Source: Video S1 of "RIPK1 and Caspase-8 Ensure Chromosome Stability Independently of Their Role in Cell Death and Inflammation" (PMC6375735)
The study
The authors ask whether RIPK1 and Caspase-8, known from cell death and inflammation, have any role in dividing cells. They use drugs, knockdown and knockout cells.

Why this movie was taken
It is the DMSO (vehicle) condition of a live-imaging set; the companion movies show cells given a SMAC mimetic (SM, an IAP inhibitor), alone or with a RIPK1 kinase inhibitor. Human HT1080 cells, not synchronised, were pre-incubated for 2 h with 10 nM SiR-DNA, a far-red DNA dye (shown in grey), then treated. Single panel; spinning disc confocal, 40x objective, maximum projection of stacks. Stated timing: a frame every 6 min for 10 h, but this does not fit the 179 frames (the legend also equates 5 h with 90 frames), so the true interval is unsure. No printed clock or scale bar.

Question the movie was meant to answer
How long does mitosis last, from nuclear envelope breakdown to anaphase onset, and how do the chromosomes behave during it in this condition?

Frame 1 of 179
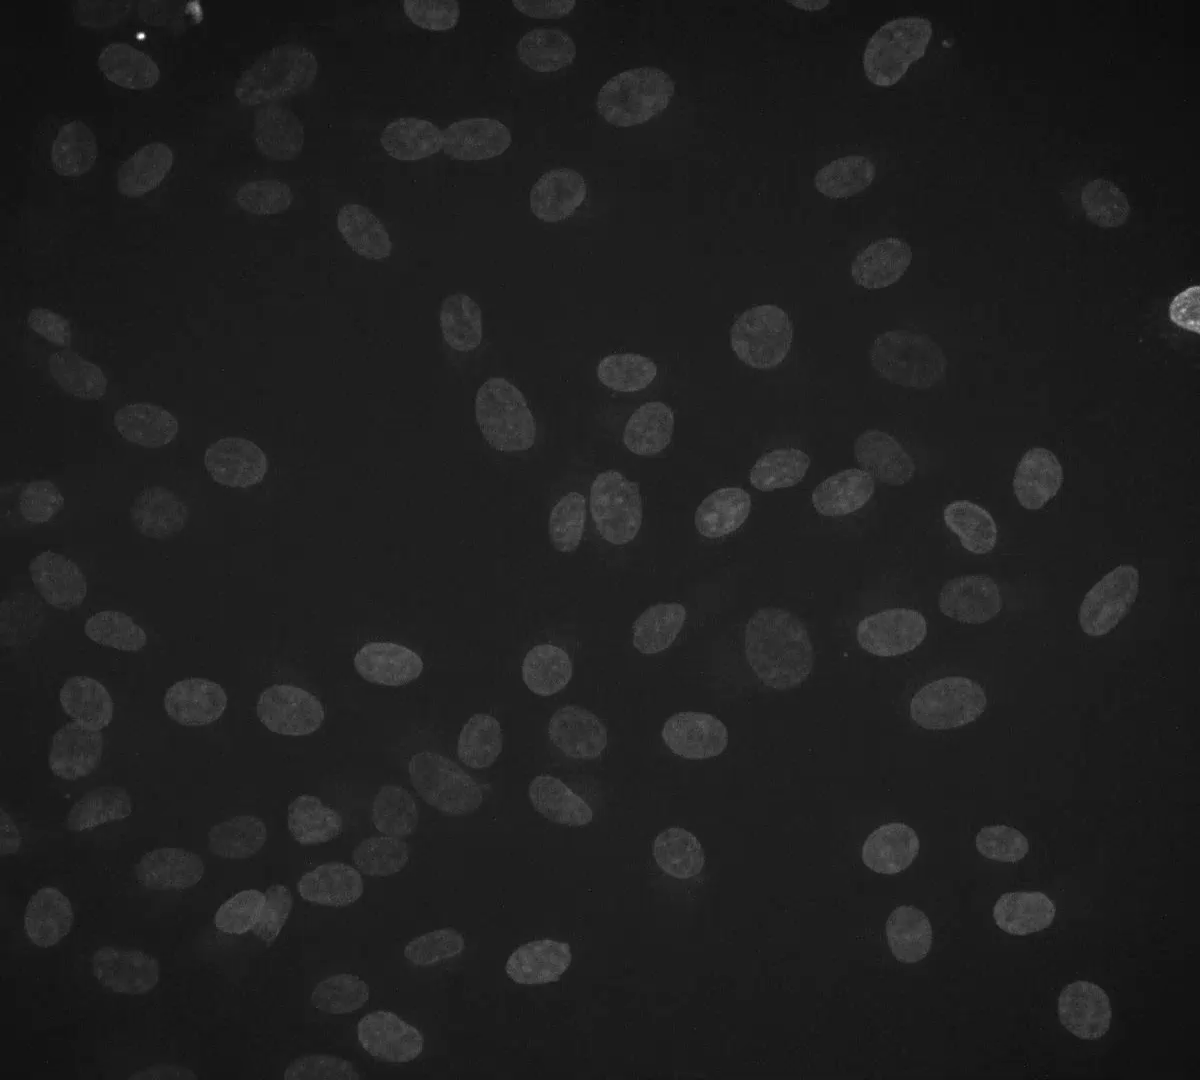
These HT1080 cells are cycling out of step, and SiR-DNA, which fluoresces when bound to the DNA minor groove, shows only their chromatin. In a normal division, CDK1–cyclin B drives chromosome condensation and envelope breakdown, and spindle microtubules then capture the kinetochores. The spindle assembly checkpoint holds back the APC/C until every kinetochore is attached, after which separase cuts cohesin and the sisters part. The time from envelope breakdown to anaphase therefore reports mainly how quickly chromosomes attach and satisfy the checkpoint. The study asks whether RIPK1 and Caspase-8 influence this process, and these cells, probably the vehicle control, should supply the baseline. Envelope and spindle are unlabelled, so breakdown has to be inferred from chromatin shape.

At the start, nearly all of the several dozen cells are in interphase: their nuclei are smooth ovals with dim, finely mottled, decondensed chromatin, and I see no clear metaphase plate or separating anaphase set. Nuclear size varies, as expected from mixed cell-cycle stages and possibly ploidy, and some close pairs may be recent sisters. One much brighter nucleus, cut off by the field edge, could be condensing for prophase, dying, or simply taking up more dye; later frames may decide. The absence of obvious mitoses fits mitosis being a short part of the cycle.

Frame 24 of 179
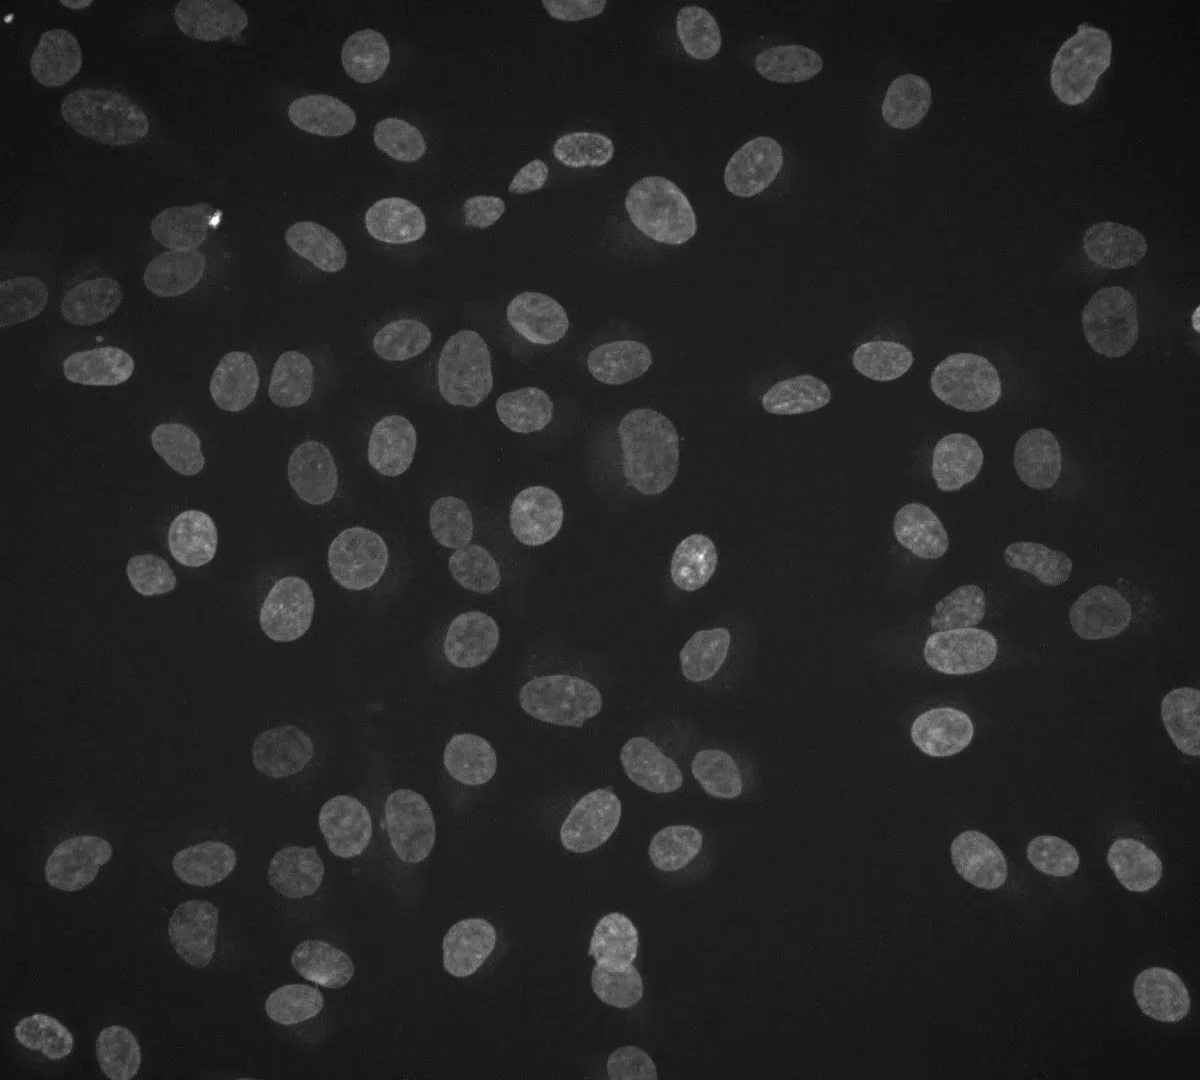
At least two cells completed chromosome segregation, so their spindles captured the chromosomes and satisfied the checkpoint quickly. A right-hand cell went from a condensing, patchy nucleus at frame 3 to scattered chromosomes at 4, an edge-on plate at 5–6 and two compact sets at 8: about four frames from envelope breakdown to anaphase. That nucleus's bright rim in frame 1 was therefore prophase, revising my all-interphase reading. By frame 16 its daughters' chromatin covered about three times the area it had at anaphase, though it was still grainy. An upper cell lost its nuclear outline between frames 11 and 12, held a plate at 13–15 and parted its sisters at 17, about five frames, leaving two small daughter nuclei now. In both cells the plate turned end-on for one frame just before anaphase (7 and 16), showing the metaphase chromosomes as a hollow ring. A third plate, at the lower edge, was splitting at 12 as it left view. I see no lagging chromosomes.

The persistently bright edge nucleus did not visibly divide, which argues against prophase. Most others moved substantially, probably through HT1080 migration, and brightened as a population, more likely through dye uptake than condensation. The upper nucleus with a bright, patchy rim may be next to enter mitosis.

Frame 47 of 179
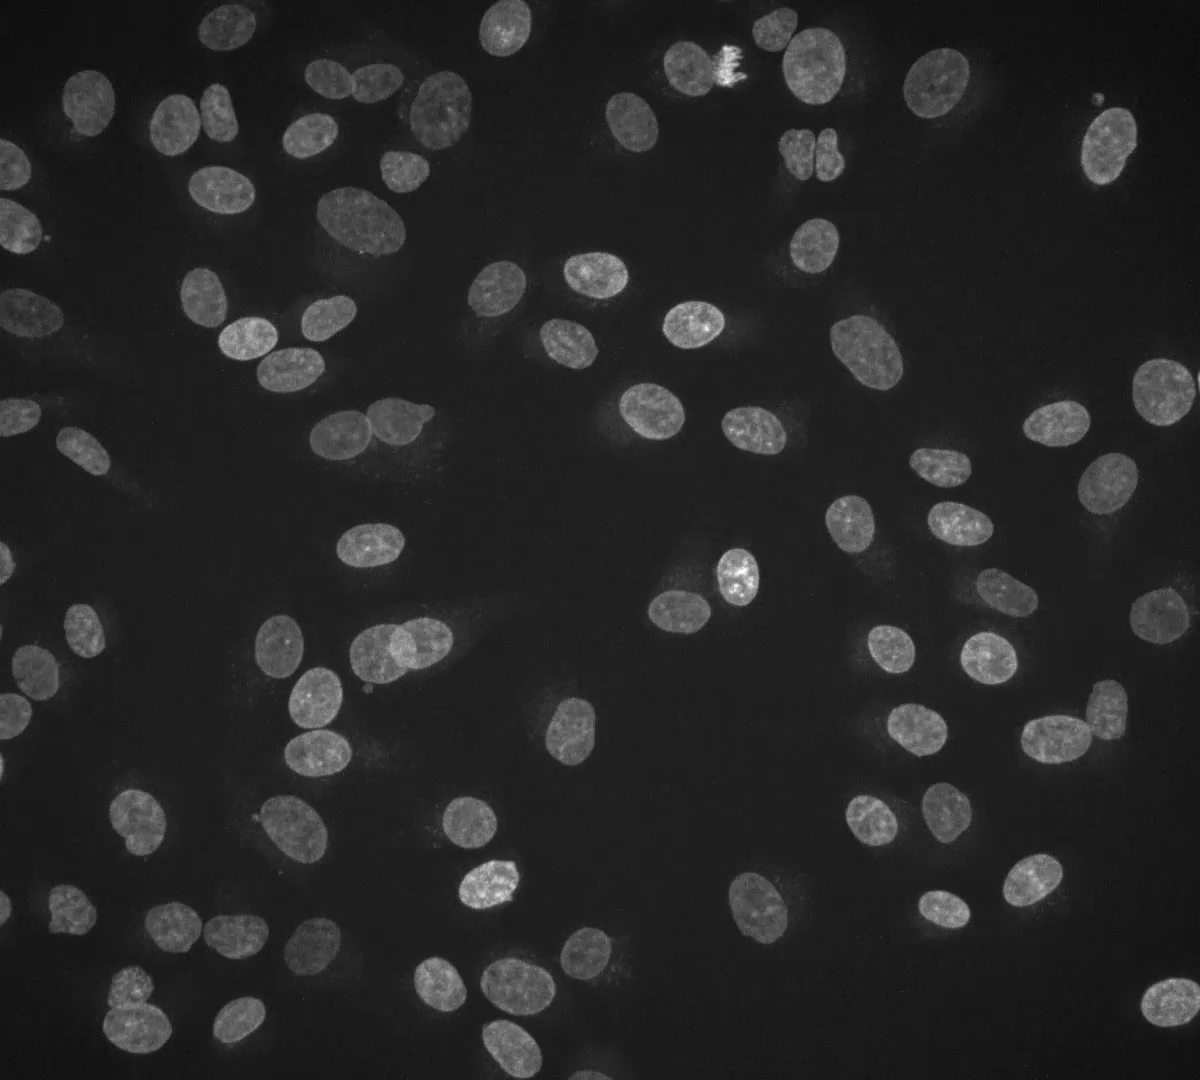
The cells keep passing the spindle checkpoint quickly: two more segregated their chromosomes and a third is at metaphase. The upper cell with the patchy nuclear rim did enter mitosis, with scattered chromosomes at frame 25, a plate at 27–28 and two sets by 29, so breakdown to anaphase took about four frames. A lower-left cell condensed inside an intact outline at 24–25, showed free chromosomes at 26, turned its plate end-on at 31 and had two compact sets at 32, about six frames. With the earlier pair, normal divisions here take four to six frames: about 24–36 min at 6 min per frame, or 13–20 min if 90 frames equal 5 h.

After anaphase, falling CDK1 activity normally lets chromatin decondense and envelopes reform. Lobed nuclei near the upper division are probably still rounding up, although crowding with earlier daughters makes parentage uncertain.

Another upper cell is slower. It was in prophase at 38–39, had condensed chromosomes by 40 and a band-like array at 41–42, tipped to a rosette at 44–45 and now shows an edge-on plate with arms projecting, already seven frames after breakdown. The persistently bright, speckled central nucleus never divided, so bright foci alone do not mark mitotic entry.

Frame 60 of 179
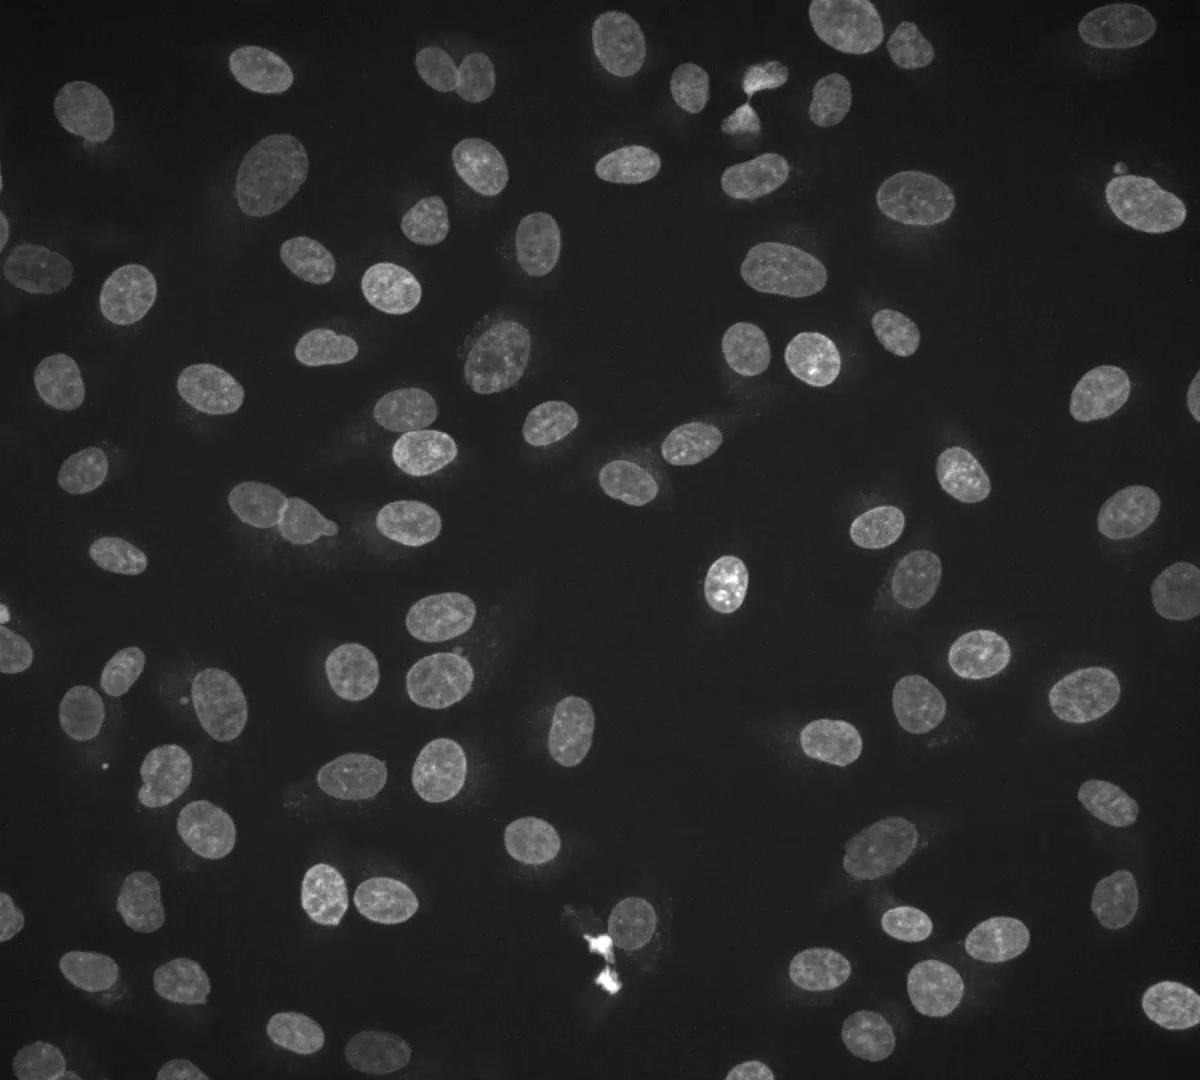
Mitosis still ends in segregation, but the two latest cells took about twice as long as the earlier ones, and one divided badly. The upper metaphase cell parted its sisters at frames 50–51, ten or eleven frames after breakdown, against four to six before. Its sister sets were joined by DNA from the start. At frame 60 the daughter nuclei remain tapered toward each other and linked by a fine strand, probably a chromatin bridge. Unresolved sister catenation, incomplete replication or a dicentric chromosome could cause it, and tension would explain the pointed nuclei. The small DNA body travelling with the upper-right nucleus may be a micronucleus from an earlier error.

A lower cell shows almost the whole sequence: a wrinkled, condensing nucleus at frames 49–50, separate chromosomes at 51, a rosette at 53, a plate at 56 that tightens by 58 and turns end-on at 59, and two sets at 60. Breakdown to anaphase took about nine frames: 30 min if 90 frames equal 5 h, or 54 min at 6 min per frame. Material lies between its sets, but this early in anaphase it could be trailing arms. With so few cells, the slowing could be chance or growing stress.

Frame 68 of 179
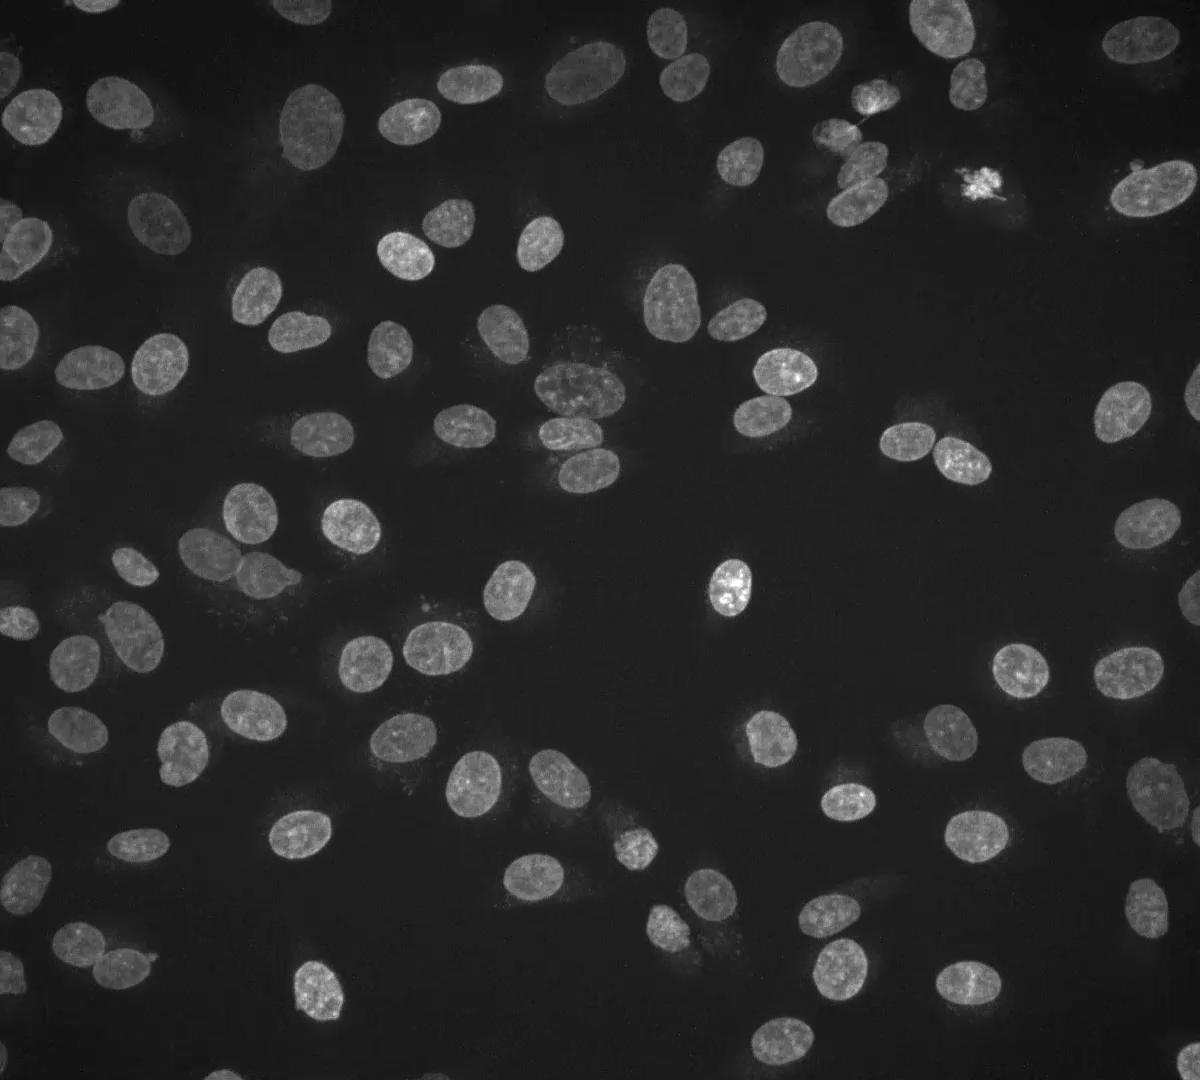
The two recent divisions now part ways. In the lower cell the material between the sister sets was gone by frame 61, so it was probably trailing chromosome arms. Its daughters lost compaction from frame 63 and are now separate, rounded nuclei with grainy, still-decondensing chromatin. The upper pair remain tied by a fine DNA strand at least 17 frames after anaphase, which strengthens the chromatin-bridge reading because ordinary trailing arms retract within a few frames. Both nuclei stay irregular and streaked, perhaps pulled by the tether. In other human cells, Aurora B can delay abscission around such a bridge; membranes are unlabelled here, so that cannot be tested.

A new cell near the upper right entered mitosis. Its nucleus was intact at frame 63, condensed into clumps by 65 and became a ragged chromosome cluster by 67, so the envelope probably broke down between 65 and 67. It is now in prometaphase, with some chromosomes still outlying and no clear plate, and its checkpoint is presumably still active.

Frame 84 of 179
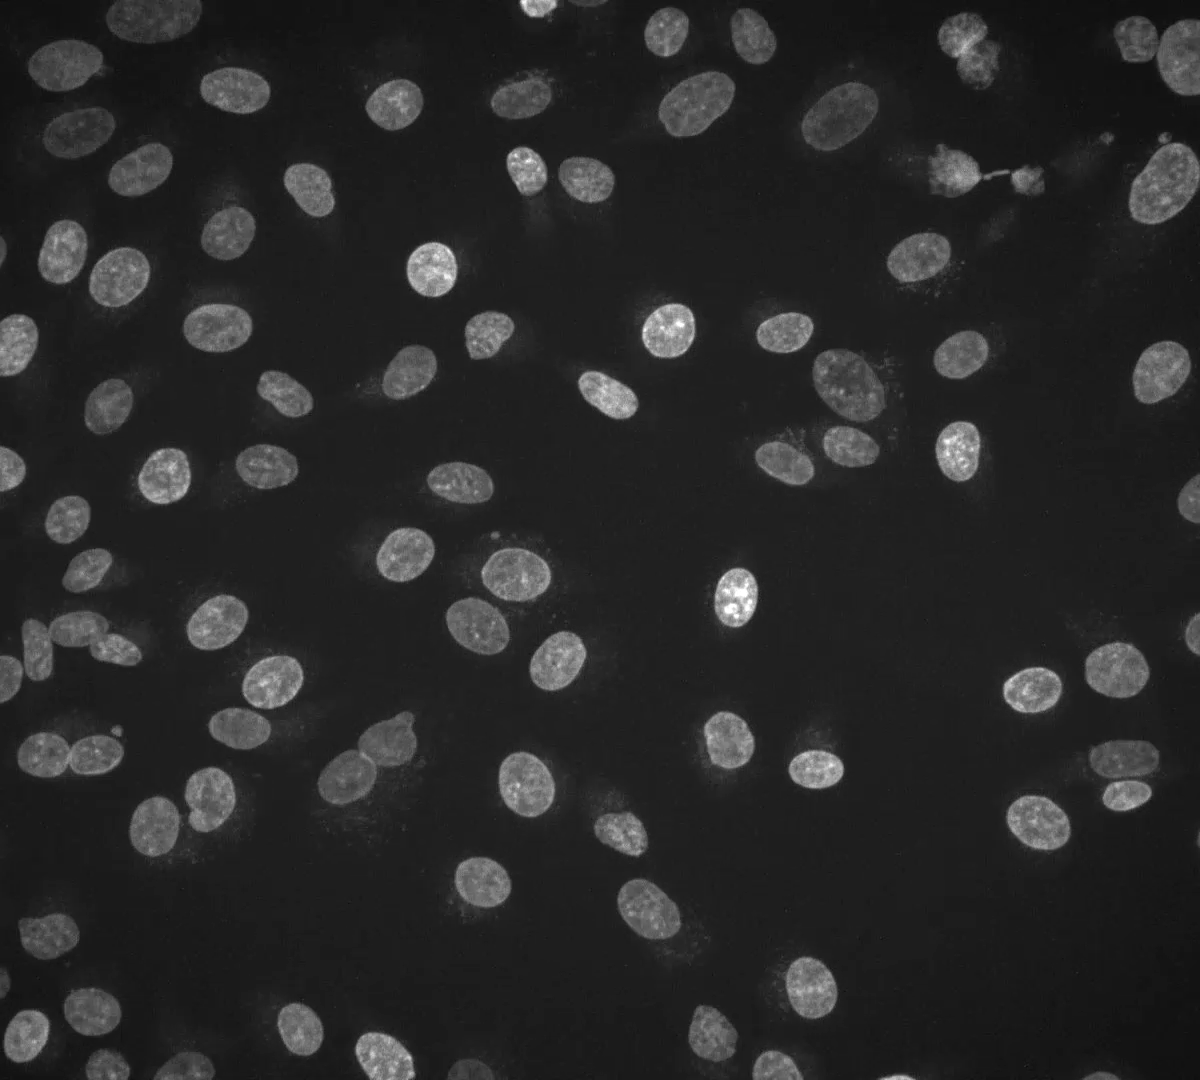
The upper-right cell passed its checkpoint, but it divided its chromatin unequally. Its chromosomes formed a plate with outliers at frames 71–73, tightened, and by 77 made two unequal sets joined by a thick DNA bridge, about 11 frames after breakdown, so there was no long arrest. The larger set holds roughly three-quarters of the DNA signal, and a small DNA body lies beyond the smaller set, probably left out of both. The bridge has since thinned but persists. The checkpoint senses kinetochore attachment, so it can miss merotelic attachments, tangled sisters or dicentric chromosomes; any of these could be the cause.

The earlier bridged daughters drew together from about frame 73 and now abut as lumpy nuclei, with a bright seam where the strand ran; failed cytokinesis is possible but untestable without membranes. The lower daughters, by contrast, separated and decondensed normally.

A condensed, ring-like chromatin mass appeared at the upper edge at 80–81, where an intact nucleus had stood at 77–79, so another cell has probably entered mitosis there.

Two bridges among so few divisions need not mean unstable controls: in other human cells, SiR-DNA at 20 nM and above plus 640 nm light tangles sister chromatids and causes bridges (PMC10509460). This movie cannot show that cause directly.

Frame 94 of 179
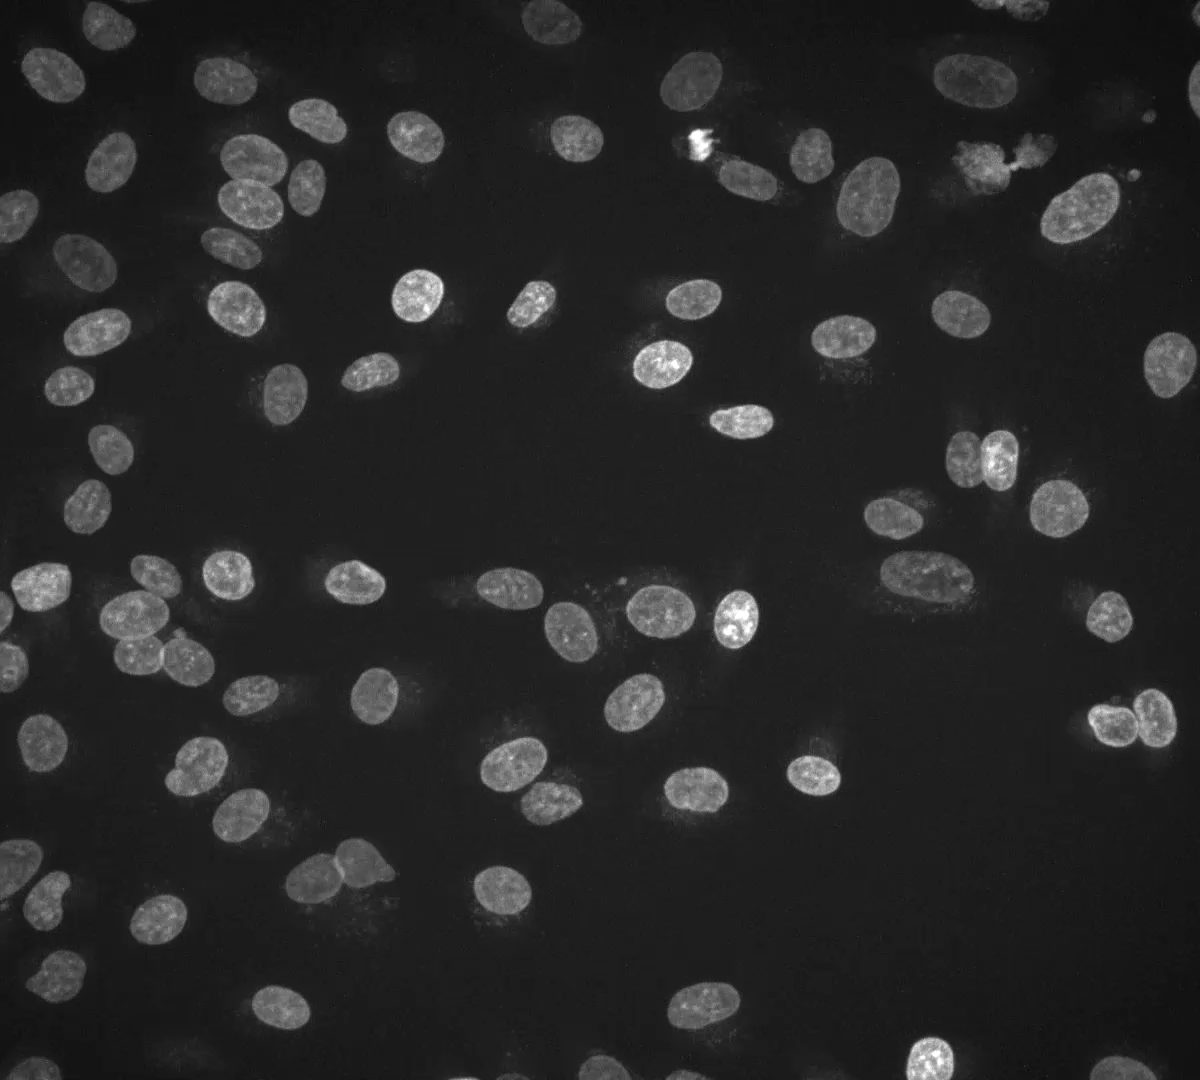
At least one cell looks held in mitosis. The condensed chromatin seen at the upper edge since frame 80 came fully into view at 91. It is band-like at 92 and 94, with fine projections like chromosome arms, but has not parted into two sets. At about 14 frames it has already outlasted every division timed here, so an active checkpoint is the likeliest reason. Pyknotic chromatin of a dying cell is possible, but usually looks smooth and round. With one such cell among several dozen, a general arrest is still unlikely.

The unevenly divided cell has not resolved its sisters: the bridge persisted through frame 92, and by 94 the two chromatin masses have drawn closer, leaving a short connection, while the smaller has spread and become ragged. This resembles the earlier bridged pair. The cells may be respreading, or cytokinesis may be failing and the halves regressing into one cell, but membranes are needed to decide.

No other cell clearly broke down its envelope. The bright-rimmed nucleus at the right grew folded and coarsely textured from 91 and might be approaching prophase, although contact with its neighbour from 92 could also be deforming it.

